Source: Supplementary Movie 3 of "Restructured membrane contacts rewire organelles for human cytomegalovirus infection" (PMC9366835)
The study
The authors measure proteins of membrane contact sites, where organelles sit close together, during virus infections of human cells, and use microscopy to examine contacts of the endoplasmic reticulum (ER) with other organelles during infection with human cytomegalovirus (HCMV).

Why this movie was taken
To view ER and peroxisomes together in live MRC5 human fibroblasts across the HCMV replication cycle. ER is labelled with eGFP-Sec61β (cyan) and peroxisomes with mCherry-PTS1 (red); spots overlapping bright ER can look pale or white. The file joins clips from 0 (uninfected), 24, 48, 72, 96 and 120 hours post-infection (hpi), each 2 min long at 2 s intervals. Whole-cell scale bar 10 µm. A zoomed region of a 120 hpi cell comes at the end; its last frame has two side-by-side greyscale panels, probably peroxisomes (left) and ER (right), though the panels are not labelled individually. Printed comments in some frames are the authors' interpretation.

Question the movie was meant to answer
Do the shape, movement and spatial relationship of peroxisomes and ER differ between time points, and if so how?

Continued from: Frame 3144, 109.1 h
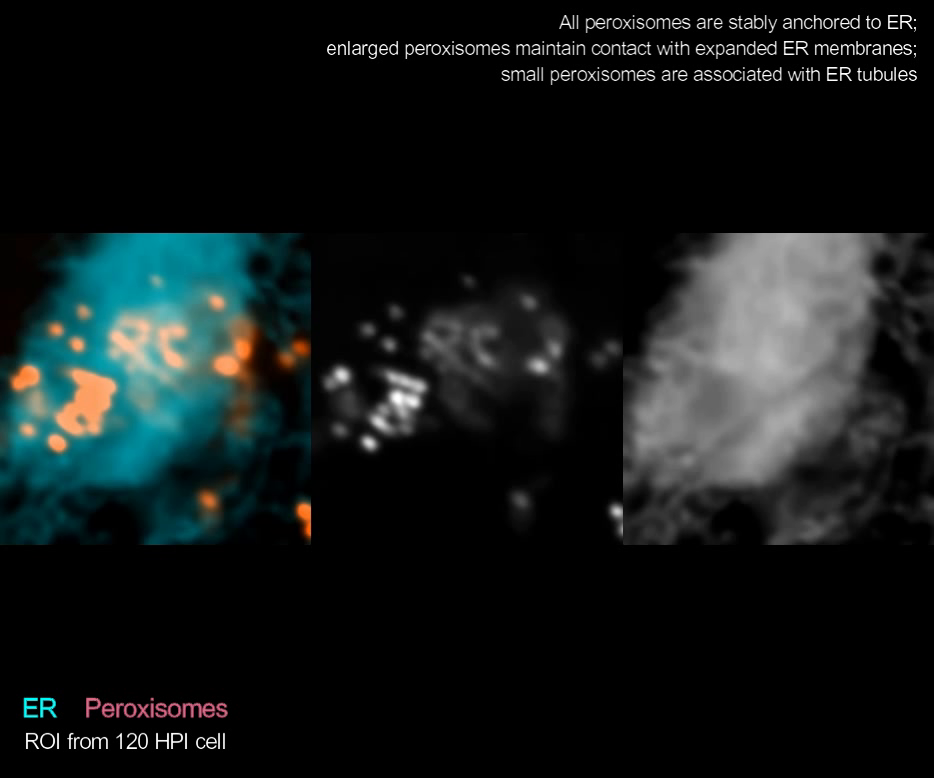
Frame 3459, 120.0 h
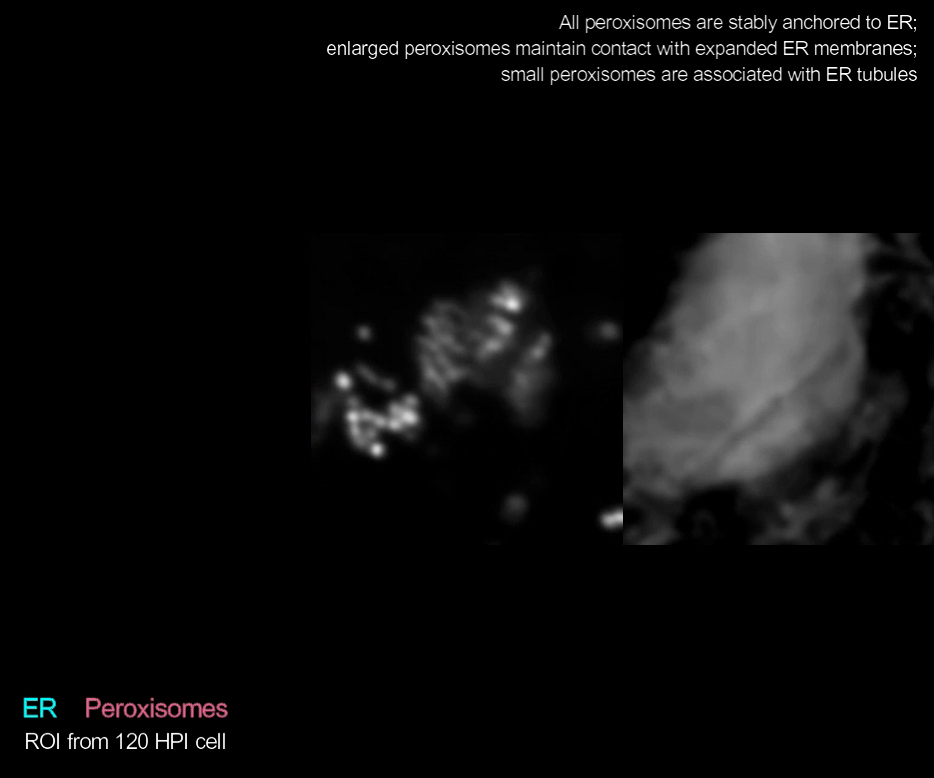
At 120 hpi, the ER patch retains its peroxisome groups for this clip of up to two minutes while the members rearrange within them. The group in the ER-poor pocket changes from short parallel rods to a beaded, branching chain. The dimmer group sharpens, fades, then resolves into spots and stripes, with bright members now gathered at its outer edge. Focus drift probably contributes, but the changing shapes favour packed, moving peroxisomes over one giant organelle. The curved strands and rods therefore need not be deformed or elongated peroxisomes; stripes recurring in the second group could reflect movement during scanning.

A thin dark cleft opens in the lower patch, so this ER is still being reshaped or a different layer is in view. Several small peroxisomes nearby barely move, consistent with tethering. Anchoring thus fits groups and some individuals, not "all"; crowding remains possible. Across these clips, late cells differ mainly by large ER patches and peroxisome accumulations, without a general arrest of movement, although one cell per time point cannot establish a trend.

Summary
The ER and peroxisomes of MRC5 fibroblasts cooperate in lipid metabolism; in other cells, ACBD5–VAPB tethers hold them together and restrict peroxisome movement (PMC5294785). In the uninfected cell, a tubular ER continually redraws its polygons while small, round peroxisomes mostly stay in place beside it; one runs about 6 µm and turns back, probably on microtubules. At 24 hpi this continues, with a run of about 7 µm inward and 10 µm out. At 48 hpi, peroxisome groups tighten and loosen, one forms a ring with rod-like members, and others hold their places as the ER around them is rebuilt. At 72 hpi, a PTS1-rich mass 4–5 µm wide appears, and at least its upper part resolves into separate bodies. At 96 hpi, two bodies of about 2.5 µm accompany a Sec61β-rich patch about 18 µm long. At 120 hpi, a patch of about 12 µm retains peroxisome groups whose members rearrange. Sizes at 96 and 120 hpi assume a 7 µm close-up, because no scale bar is printed there. Each clip spans two minutes and its close-up replays the same minutes, so changes between time points compare different cells.

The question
Partly. Peroxisome shape differs mainly by rod-like and grouped forms at 48 hpi (frame 40.1 h), large PTS1-rich bodies at 72 (62.9 h) and 96 hpi (85.7 h, 96.9 h) and packed groups at 120 hpi (109.1 h, 120.0 h). Small round peroxisomes persist throughout. ER changes from a mostly tubular mesh (0.0 h, 29.1 h) to a mesh plus large patches at 96 and 120 hpi. Movement shows no progressive arrest: in every cell about 65–90% of peroxisomes followed for 40 s stay within 0.5 µm, while a few per cent shift over 1 µm. This measure misses the fastest runs, which are clearest in the uninfected and 24 hpi close-ups. Spatially, some late peroxisomes collect at or within ER patches. Proximity at this resolution cannot prove tethering, and one cell per time point, with focus drift, cannot establish a trend.

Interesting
First, some apparently giant peroxisomes may be packed groups: the 72 hpi mass partly resolves into moving bodies, and the 120 hpi cluster into rods and beads. I am fairly confident for 120 hpi, less so for the smooth 96 hpi body. The authors' fixed 120 hpi cells show irregular, lumpy PEX14-labelled bodies against dense ER, which supports real peroxisomal membrane but not one shared lumen. Bleaching PTS1 in part of a body, correlative electron microscopy and a LAMP1 label would separate enlargement, packing and lysosomal uptake.

Second, the dense Sec61β patches may be folded or stacked ER that retains peroxisomes; strands visible at 96 hpi support this, moderately. They are not general: the authors' 96 and 120 hpi cells filmed with the same ER marker and mitochondria show no such patch. Overexpressed ER proteins can also build stacked ER (PMC8430881). Endogenous ER proteins in infected and mock cells, and patch retention after ACBD5 depletion, which the authors report prevents enlargement, would test both.

Third, the 96 hpi ER-poor region, with small peroxisomes at its border, may be the viral assembly compartment, perhaps placing lipid supply near envelopment. Elsewhere that compartment lies in the nucleus's hollow (PMC3447744), whereas a convex side faces it here, so its identity is only possible and the function a guess. A pp28 label and peroxisome tracking after dynein inhibition would test them.

